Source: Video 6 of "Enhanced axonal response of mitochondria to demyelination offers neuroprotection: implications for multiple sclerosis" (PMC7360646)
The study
The authors label neuronal mitochondria in cultured mouse cerebellar slices, remove myelin with lysolecithin, and film mitochondria in Purkinje cell axons to test how they respond to myelin loss.

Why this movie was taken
It is one of a set of live recordings of myelinated and demyelinated axons; by its number this should be a demyelinated one, filmed directly after 17 h in lysolecithin, though this is not labelled. Mitochondria carry mEOS2, a protein that turns from green to red under 405 nm light. The most proximal 50 µm of axon was photoconverted just before filming: red marks mitochondria already in that segment, green marks unconverted mitochondria. Single panel, a confocal stack 8–12 µm deep, one frame per minute for 20 min. The cell body side should be left. The imaged segment is stated as 85 µm long; no scale bar.

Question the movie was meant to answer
Do mitochondria move into, out of or along this stretch of axon, in which direction, and how do green and red ones behave?

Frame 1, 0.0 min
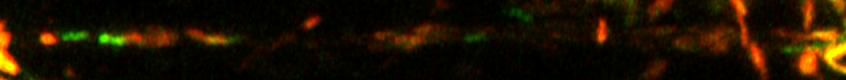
This is the first stretch of a Purkinje cell axon, the cell's only output cable, with its mitochondria labelled by mEOS2. These mitochondria supply ATP, much of it for the Na⁺/K⁺ pumps that restore ion gradients after firing, and they buffer calcium. Some axonal mitochondria sit anchored, while others ride microtubules, driven outward by kinesin and back toward the soma by dynein; in other cerebellar slice cultures about a third stayed put over 20 min and the rest moved outward or inward in similar numbers (PMC4551771). Losing myelin exposes more membrane and probably raises pumping costs, so the experiment asks whether the cell body sends extra mitochondria into the axon. Photoconversion marks the residents, so an unconverted mitochondrion inside the converted segment is a candidate newcomer.

At the start, the axon holds a sparse, discontinuous row of short mitochondria separated by long empty stretches. Most carry converted mEOS2, as residents should, but two strongly unconverted ones already lie near the soma end, and a fainter one sits about midway. They may have just entered, or may have escaped conversion. Mitochondria with both signals could be partly converted, fused or overlapping in the projected stack. The bright, oblique profiles at the distal end probably belong to neighbouring processes; their converted signal makes the conversion boundary uncertain there. One frame cannot show who is moving.

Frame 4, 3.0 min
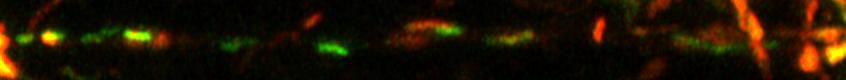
The axon is actively redistributing mitochondria, and the clearest movement is outward. The brightest unconverted mitochondrion near the soma end passes the two diffuse converted residents by 2 min, probably with another alongside it. If the field spans 85 µm, it covers about 9 µm in 2 min, roughly 0.07 µm/s, a pace kinesin could give along microtubules. Its fate at 3 min is uncertain: a bright unconverted mitochondrion then lies about 13 µm farther out, but a fainter one already occupied that place at 1 and 2 min, so it may be a different organelle that had stopped there. More unconverted mitochondria appear behind it near the soma end, which supports supply from the cell body over escaped conversion.

Residents move too. An elongated converted mitochondrion, starting beyond the diffuse pair, probably advances more than 20 µm to mid-axon by 3 min, with its longest step between 1 and 2 min. The diffuse residents themselves stay put, probably anchored or paused. Farther out, unconverted signal appears by 1 min and remains, suggesting a traveller that stopped; it could have come from either direction. Signals that become mixed, as on the compact resident at the soma end, probably reflect overlap; fusion is unproven. One-minute sampling leaves some identities uncertain.

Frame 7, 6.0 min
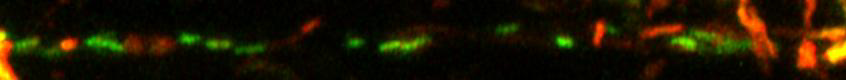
Outward transport continues, and it now clearly includes a resident. The elongated converted mitochondrion that reached mid-axon runs distally every minute and passes the short converted profile. If the field spans 85 µm, it covers about 23 µm in 3 min, roughly 0.13 µm/s, again consistent with kinesin. Its last step is only about half as long as the two before, so it slows beyond that profile. The segment is therefore passing some of its own mitochondria outward while unconverted ones arrive behind.

Those arrivals keep coming: by 6 min a train of unconverted mitochondria extends from the soma end past the two diffuse residents, which hardly move and are probably anchored. Travel is intermittent. The bright unconverted mitochondrion seen before mid-axon at 3 min nearly halts until 4 min, creeps forward, then probably advances about 6 µm in the last minute with another behind it.

The bright mixed signals near the soma end separate into unconverted mitochondria and converted ones, which favours overlap over fusion. One of those, the compact resident, creeps about 2 µm outward. Unconverted signal also builds up distally, possibly as arrivals slow there. No clear inward run is resolved, though crowding could hide one.

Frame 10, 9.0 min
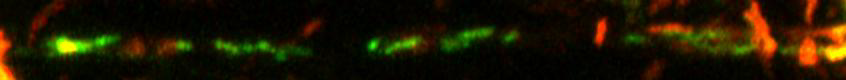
The converted mitochondrion that ran down the axon has now stopped. It sits just beyond the short converted profile at 7, 8 and 9 min, less than 1 µm from where it was at 6 min (if the field spans 85 µm), so it has probably docked or paused. Meanwhile the soma end still supplies unconverted mitochondria. A bright newcomer enters at 7 min, moves outward roughly 4 µm in a minute, and by 9 min overlaps the compact converted resident, where the two signals mix. Contact or fusion is possible, but mitochondria stacked in the projection would look the same, and earlier mixtures separated again. Farther along, unconverted mitochondria pass over the two diffuse residents, which stay in place, supporting anchoring while motors carry others past.

The stretch between mid-axon and the short profile empties between 7 and 8 min, then partly refills by 9 min, so flow is bursty. Where its mitochondria went is open. Unconverted signal does not rise farther out, while it grows by about two-thirds around mid-axon on the soma side; arrivals from behind could explain that, but so could a return. One small bright mitochondrion at 7 min already lies about 3 µm closer to the soma than its likely position at 6 min, a possible inward step. A fast outward run beyond the field or a shift out of focus would also fit.

Distally, unconverted signal reshapes into a loop, then longer strands reaching past the long oblique profile, suggesting that mitochondria crowd there and some continue outward.

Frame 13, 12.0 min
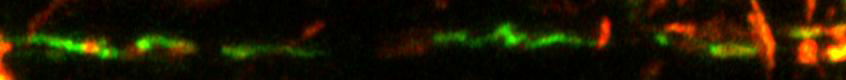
The cell body keeps feeding unconverted mitochondria into the axon, and the compact resident now takes a real outward step. By 10 min the newcomer stacked on it has separated from it, so the mixed signal at 9 min was probably overlap or brief contact rather than lasting fusion. Another newcomer enters behind. The compact resident had crept about 3 µm outward by 8 min and slips back about 1 µm by 10 min; in the last minute it shifts outward by almost 3 µm (assuming an 85 µm field). The diffuse residents beside it hold position, so this is movement of the organelle and not of the tissue, and it was loosely held, not permanently anchored.

An unconverted mitochondrion occupies the gap before mid-axon at 10 min and has left by 11 min, probably having run outward at about 0.1 µm/s. Beyond mid-axon, scattered mitochondria gather into a chain reaching almost to the short converted profile. They may be queuing end to end; a fused network is unproven. Past that profile the converted mitochondrion that stopped there stays in place; unconverted signal covers much of it at 10 and 11 min and has mostly gone by 12 min, again favouring overlap over fusion. Farther out, the loop gives way to a compact strand with both signals, either overlap or one organelle carrying both. No inward run is clear.

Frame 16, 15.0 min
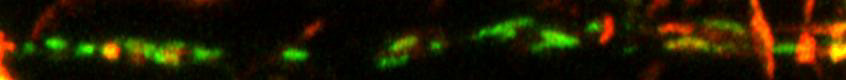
Unconverted mitochondria are moving through this axon as separate carriers, passing one another's stopping places. The chain beyond mid-axon breaks up by 13 min, and its leading part probably passes the short converted profile. This favours a queue of individual mitochondria over one stable fused network, though fission cannot be excluded.

Behind it, an elongated unconverted mitochondrion leaves the stretch past the diffuse residents. It appears to cover about 6 µm in the first minute and 10 µm in the next (assuming an 85 µm field), or 0.1 to 0.17 µm/s, then slows to about half that, as motor-driven cargo often does. A second group follows it, with members reaching mid-axon by 15 min.

The compact resident takes one more outward step of about 2 µm, then stalls by 13 min, so its movement is intermittent. Newcomers still enter behind it, and one pauses there. The converted mitochondrion docked beyond the short profile stays put.

Distally, unconverted signal appears beyond the long oblique profile at 14 and 15 min, suggesting onward export. At the same time the strand with both signals before that profile moves the other way: it lies about 3 µm closer to the soma at 14 min and about 1.5 µm closer again at 15 min. Its two signals and similar length make one organelle stepping inward, perhaps on dynein, more likely than replacement, though one-minute sampling does not prove it.

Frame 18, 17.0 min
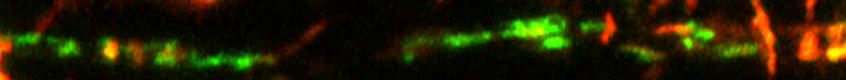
The axon now moves mitochondria outward in pulses that bunch before the short converted profile. Unconverted signal there about doubles by 16 min, as mitochondria merge into a bright cluster, and mostly remains at 17 min, although one below it advances about 3 µm (assuming an 85 µm field). Probably they slow or pause at a shared stretch, perhaps through calcium or ATP demand or physical crowding. A patch with both signals inside the cluster also moves about 3 µm outward by 17 min, so it is carried with the newcomers and is unlikely to be a fixed resident beneath them; fusion is unproven.

Behind it, two unconverted mitochondria occupy the stretch just before mid-axon at 16 min and are gone by 17 min, while a longer chain appears farther out. They probably ran about 8 to 11 µm in that minute, at a speed suited to kinesin. The next train creeps only a few micrometres past the two diffuse residents, which stay put, as does the compact one.

Beyond the short profile, the strand with both signals keeps heading toward the soma, about 1 µm in the first minute and 3 µm in the second, passing beside the docked resident. That continues its earlier steps, so it is probably a slow inward run against the main flow. Distally, unconverted mitochondria lie closer to the long oblique profile by 17 min, while the one beyond it has left, consistent with onward export.

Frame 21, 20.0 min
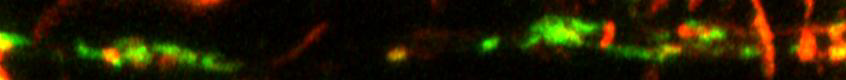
The axon ends the recording with the soma still supplying unconverted mitochondria: a bright one reaches the soma end at 20 min, while another train spreads past the residents there. The cluster before the short converted profile persists and compacts. Its trailing edge advances about 2 to 3 µm (assuming an 85 µm field) as stragglers close in, and its patch with both signals also creeps outward. By 20 min an unconverted strand extends distally from it, so the cluster is probably a slow stretch that still leaks cargo outward.

A small mitochondrion with mixed signal probably travels from the gap before mid-axon to mid-axon, about 3 µm in one minute and 6 µm in the next. Because both signals move together, this looks less like chance overlap; partial conversion, fusion or shared transport could explain it. Beyond the short profile, the strand that had been moving inward halts at 18 min, then shifts about 2.5 µm back outward by 19 min and stays there. The docked resident beside it, in place since 6 min, also changes shape and shifts 2 to 3 µm outward at 19 min. At 18 min, unconverted signal briefly appears beyond the long oblique profile, again suggesting export.

Over 20 min, movement is mostly outward and intermittent, and unconverted signal between the soma end and the short profile rises several-fold. One mixed-signal strand probably ran about 9 µm inward between 13 and 18 min before reversing. Without a myelinated comparison, this axon alone cannot show that demyelination caused the traffic.

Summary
The Purkinje cell body supplies its axon with mitochondria, probably driven outward along microtubules by kinesin, while others stay anchored or pause. At 0 min the segment holds a sparse row of mostly converted residents and a few unconverted mitochondria. By 2 min the brightest unconverted one has passed the diffuse residents near the soma, with more behind it. An elongated converted resident runs from near the soma through mid-axon, at about 0.13 µm/s from 3 to 6 min (assuming an 85 µm field), then stops just beyond the short converted profile and stays there almost to the end. By 6 min a train of newcomers reaches past two diffuse residents, which hardly move. Delivery comes in bursts: the stretch beyond mid-axon empties between 7 and 8 min, carries a chain at 12 min, and the chain breaks up by 13 min. A compact resident creeps slowly, steps about 5 µm outward between 11 and 13 min, then stalls. From 13 to 18 min a strand with both signals moves toward the soma. From 16 min newcomers bunch before the short converted profile, and the cluster persists and compacts to 20 min, as another newcomer reaches the soma end.

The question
The movie largely answers it. Unconverted mitochondria enter from the soma side and spread outward: their signal between the soma end and the short profile rises about fourfold in 20 min. They move intermittently, with probable runs near 0.1–0.17 µm/s. Converted residents differ: the diffuse pair stays, the compact one steps outward, and one runs far outward and then docks. The one probable inward run is a distal strand with both signals, which travels about 9 µm toward the soma between 13 and 18 min and then reverses by about 2.5 µm. Export past the long oblique profile is suggested, for example at 14 and 18 min, but neighbouring processes obscure it. One-minute sampling and crowding could hide other inward steps, for example between 6 and 8 min. One axon, without a labelled condition or myelinated comparison, cannot tie this traffic to demyelination.

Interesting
Newcomers bunch before the short converted profile from 16 to 20 min, where a queue formed by 12 min, and the running resident docked just beyond it at 6 min. A local calcium or ATP demand, a former node or a branch point could slow them. The bunching and docking are clear but their cause is a guess; calcium imaging, then staining for ankyrin-G and Caspr, would test it.

The inward strand is unusual in this mostly outward traffic; in other cerebellar slices inward and outward movers were about equally common (PMC4551771). Its slow pace, near 0.03 µm/s on average, and later reversal could mean that dynein and kinesin compete on one organelle. Filming every few seconds would confirm its identity. Because its two signals move together, as do those of a small mitochondrion at 18–20 min, one organelle may carry both; partial conversion, fusion or co-transport could explain that, and local reconversion would help to tell them apart.

Mitochondria arrive in trains separated by gaps. The soma or initial segment may release them in pulses, or pauses upstream may bunch them. Residents near the soma also differ in hold: tethers such as syntaphilin may fix the diffuse pair but not the compact one, which disrupting syntaphilin would test.

